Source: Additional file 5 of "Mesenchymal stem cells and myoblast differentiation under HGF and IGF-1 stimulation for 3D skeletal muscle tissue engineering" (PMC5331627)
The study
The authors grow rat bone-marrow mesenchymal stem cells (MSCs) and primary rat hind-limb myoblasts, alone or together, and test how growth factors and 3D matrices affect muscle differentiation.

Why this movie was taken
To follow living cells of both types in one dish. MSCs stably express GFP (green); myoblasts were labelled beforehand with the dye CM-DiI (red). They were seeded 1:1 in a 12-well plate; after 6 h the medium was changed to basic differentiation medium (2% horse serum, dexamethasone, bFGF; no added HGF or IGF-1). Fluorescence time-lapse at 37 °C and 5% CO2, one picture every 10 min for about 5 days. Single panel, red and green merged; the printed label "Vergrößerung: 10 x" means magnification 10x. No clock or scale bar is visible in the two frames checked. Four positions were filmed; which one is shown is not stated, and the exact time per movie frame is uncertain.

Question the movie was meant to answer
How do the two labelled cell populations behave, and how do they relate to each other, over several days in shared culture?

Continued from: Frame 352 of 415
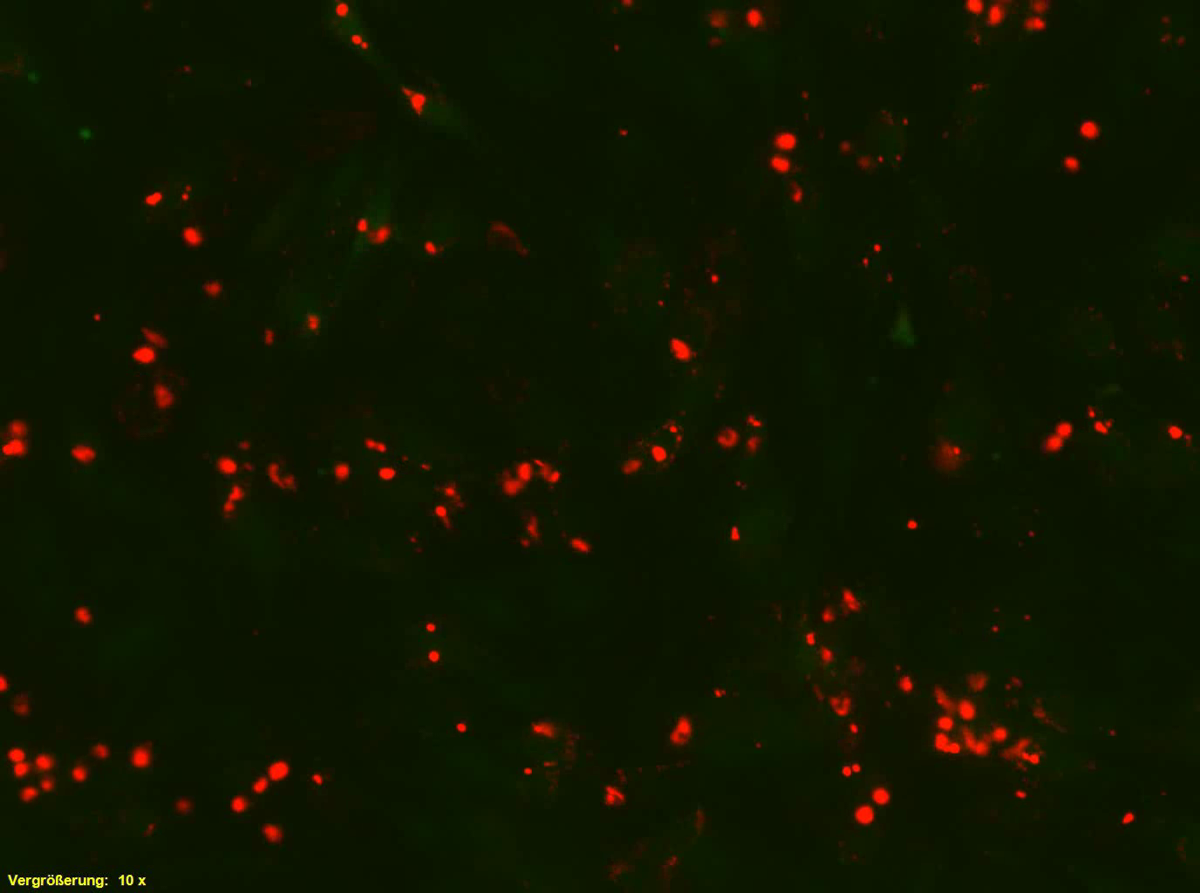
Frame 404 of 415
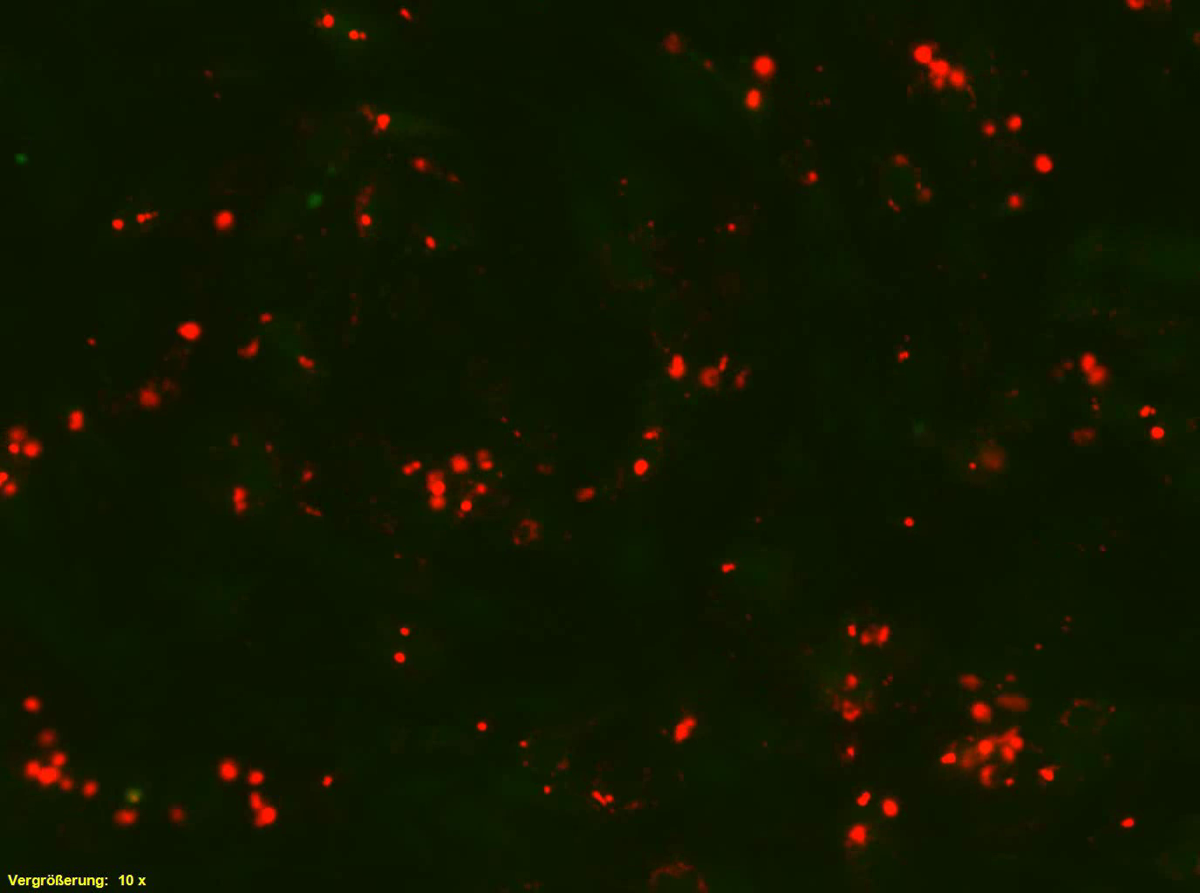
MSCs are still dividing and moving their myoblast-derived cargo. At upper right, an MSC condenses and parts into two cells joined briefly by a thread; left of centre and below it, two more GFP pairs form and fade. Beside the compact MSC right of centre, another contracts into one bright body, then splits into two that respread. The hazy CM-DiI patch next to it stays largely outside its GFP outline during rounding and ends by the lower daughter, so an attached, out-of-focus body fits better than dye spread through that cell. GFP, CM-DiI and background all brighten for about ten frames here, so shape is safer evidence than brightness. The compact MSC itself elongates, shortens and fades with no daughters.

Near the top left, the two sets of bodies stay apart, each with its own GFP-positive daughter.

The central bodies regather into a clump, while the lower-right arc splits into an upper trio and a lower group without a GFP flare. In the lower-left group, a faint, grain-bearing GFP patch contracts into a small double-labelled body beside a compact CM-DiI body. Dye uptake or overlap is more plausible than a hybrid cell; elsewhere, membrane dye passes to co-cultured MSCs with little fusion [PMC4175751]. Bodies remain distinct, and no myotubes are visible.

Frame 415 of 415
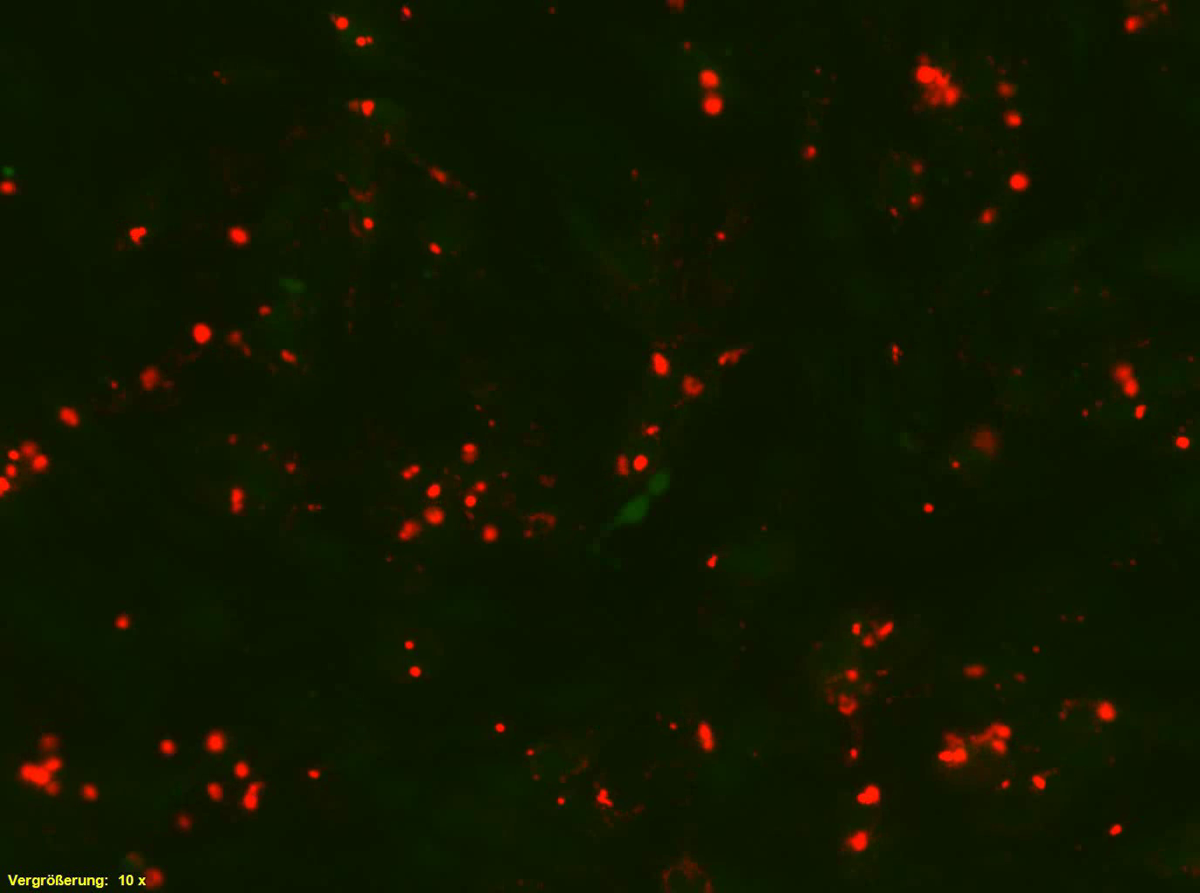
The culture ends as it has run: MSCs stay active and keep redistributing myoblast-derived bodies, with no visible muscle differentiation. Just below the central file, a flat, barely visible MSC contracts into one bright, tapered body and in the last frame is two touching GFP bodies. They carry little obvious CM-DiI, so new daughters are likely, though respreading is not yet seen.

At lower left, GFP flares between the bodies, becomes two touching lobes, then draws out and fades as the bodies separate into a left clump and a looser right group. This fits carrier division. The small double-labelled body there drifts toward the lower edge, suggesting weak attachment. At upper right, a GFP flare beside the clump also fades, yet its bodies stay together.

A compact body leaves the lower-right clump for a neighbouring grain-lined oval, perhaps carried by that MSC or passed to it. The hazy patch at right persists. Throughout, double labelling is better explained by uptake or overlap than by fusion, and no myotubes are visible.

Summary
MSCs spread, migrate and repeatedly divide, while most dye-labelled myoblasts lose their spread form and become bodies that MSCs seem to carry. Times are uncertain: about every fifth frame repeats the one before, leaving 339 distinct pictures. Ranges below assume 10 min per picture (56 h in all) or an even spread over 5 days (about 21 min each).

At frame 1, both populations are attached and intermixed. Compact CM-DiI bodies rise from about 30 at frame 4 to over 100 at frame 12 and 125 at frame 24, then persist, which suggests stress, weak adhesion or death more than mitosis. From about frame 10, MSCs round into a GFP disc, become a touching pair and respread, usually within a few frames; more than thirty such sequences are visible through frame 415. GFP-positive area grows from about 4% of the field at frame 56 (8–16 h) to 20% at frame 202 (28–59 h), with no comparable rise in compact CM-DiI bodies. Between frames 56 and 104, bodies lying amid GFP move almost four times farther per picture than those without. More dye then lies in fine grains around nucleus-like ovals. A ringed body inside an MSC loses its ring near frame 190. From about frame 290 both labels and the background dim together, with a brief recovery near frame 367, so late fading is not evidence of cell loss. No myotubes are visible.

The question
Partly answered. The two populations stay intermixed but behave differently: MSCs remain active and proliferate, while most myoblasts compact early and few appear to crawl by themselves. Their main relationship seems to be MSCs carrying, probably engulfing, and redistributing myoblast-derived bodies. I see no lasting alignment or fusion; apparently joined bodies later separated (frames 265–300).

The movie does not settle whether the compact myoblasts are alive, whether most bodies lie inside or on MSCs, or whether some faint spread cells are myoblasts with diluted dye. Without muscle markers, differentiation of single cells would be missed.

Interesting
First, myoblasts lose spreading while neighbouring MSCs keep theirs and divide (frames 4–56). Labelling, light or the medium may harm myoblasts selectively. The difference is clear, the cause is not. Film unlabelled and unilluminated controls, swap the labels, and add viability and caspase reporters.

Second, MSCs may engulf myoblasts: an MSC left of centre has a CM-DiI body in a gap in its GFP by about frame 80, and a ringed body is clear there from frames 104 to 186, like the voids seen in MSCs that engulf dying cells elsewhere [PMC10349065]. I am moderately confident of uptake but not of digestion, because the ring opens abruptly while its dye falls little. Confocal stacks with lysosomal and pH-sensitive labels, plus phagocytosis inhibitors, would test it. GFP and CM-DiI together need not mean fusion, since membrane dye passes to co-cultured MSCs with little fusion [PMC4175751]; a split-reporter assay would separate the two.

Third, dividing MSCs appear to share such bodies between daughters (frames 119–125, 346–351), spreading the dye through the lineage. Some compact MSCs never divide (frames 177–251), so shape over time matters more than a GFP flash. A nuclear histone reporter in MSCs, with lineage tracking, would confirm it.

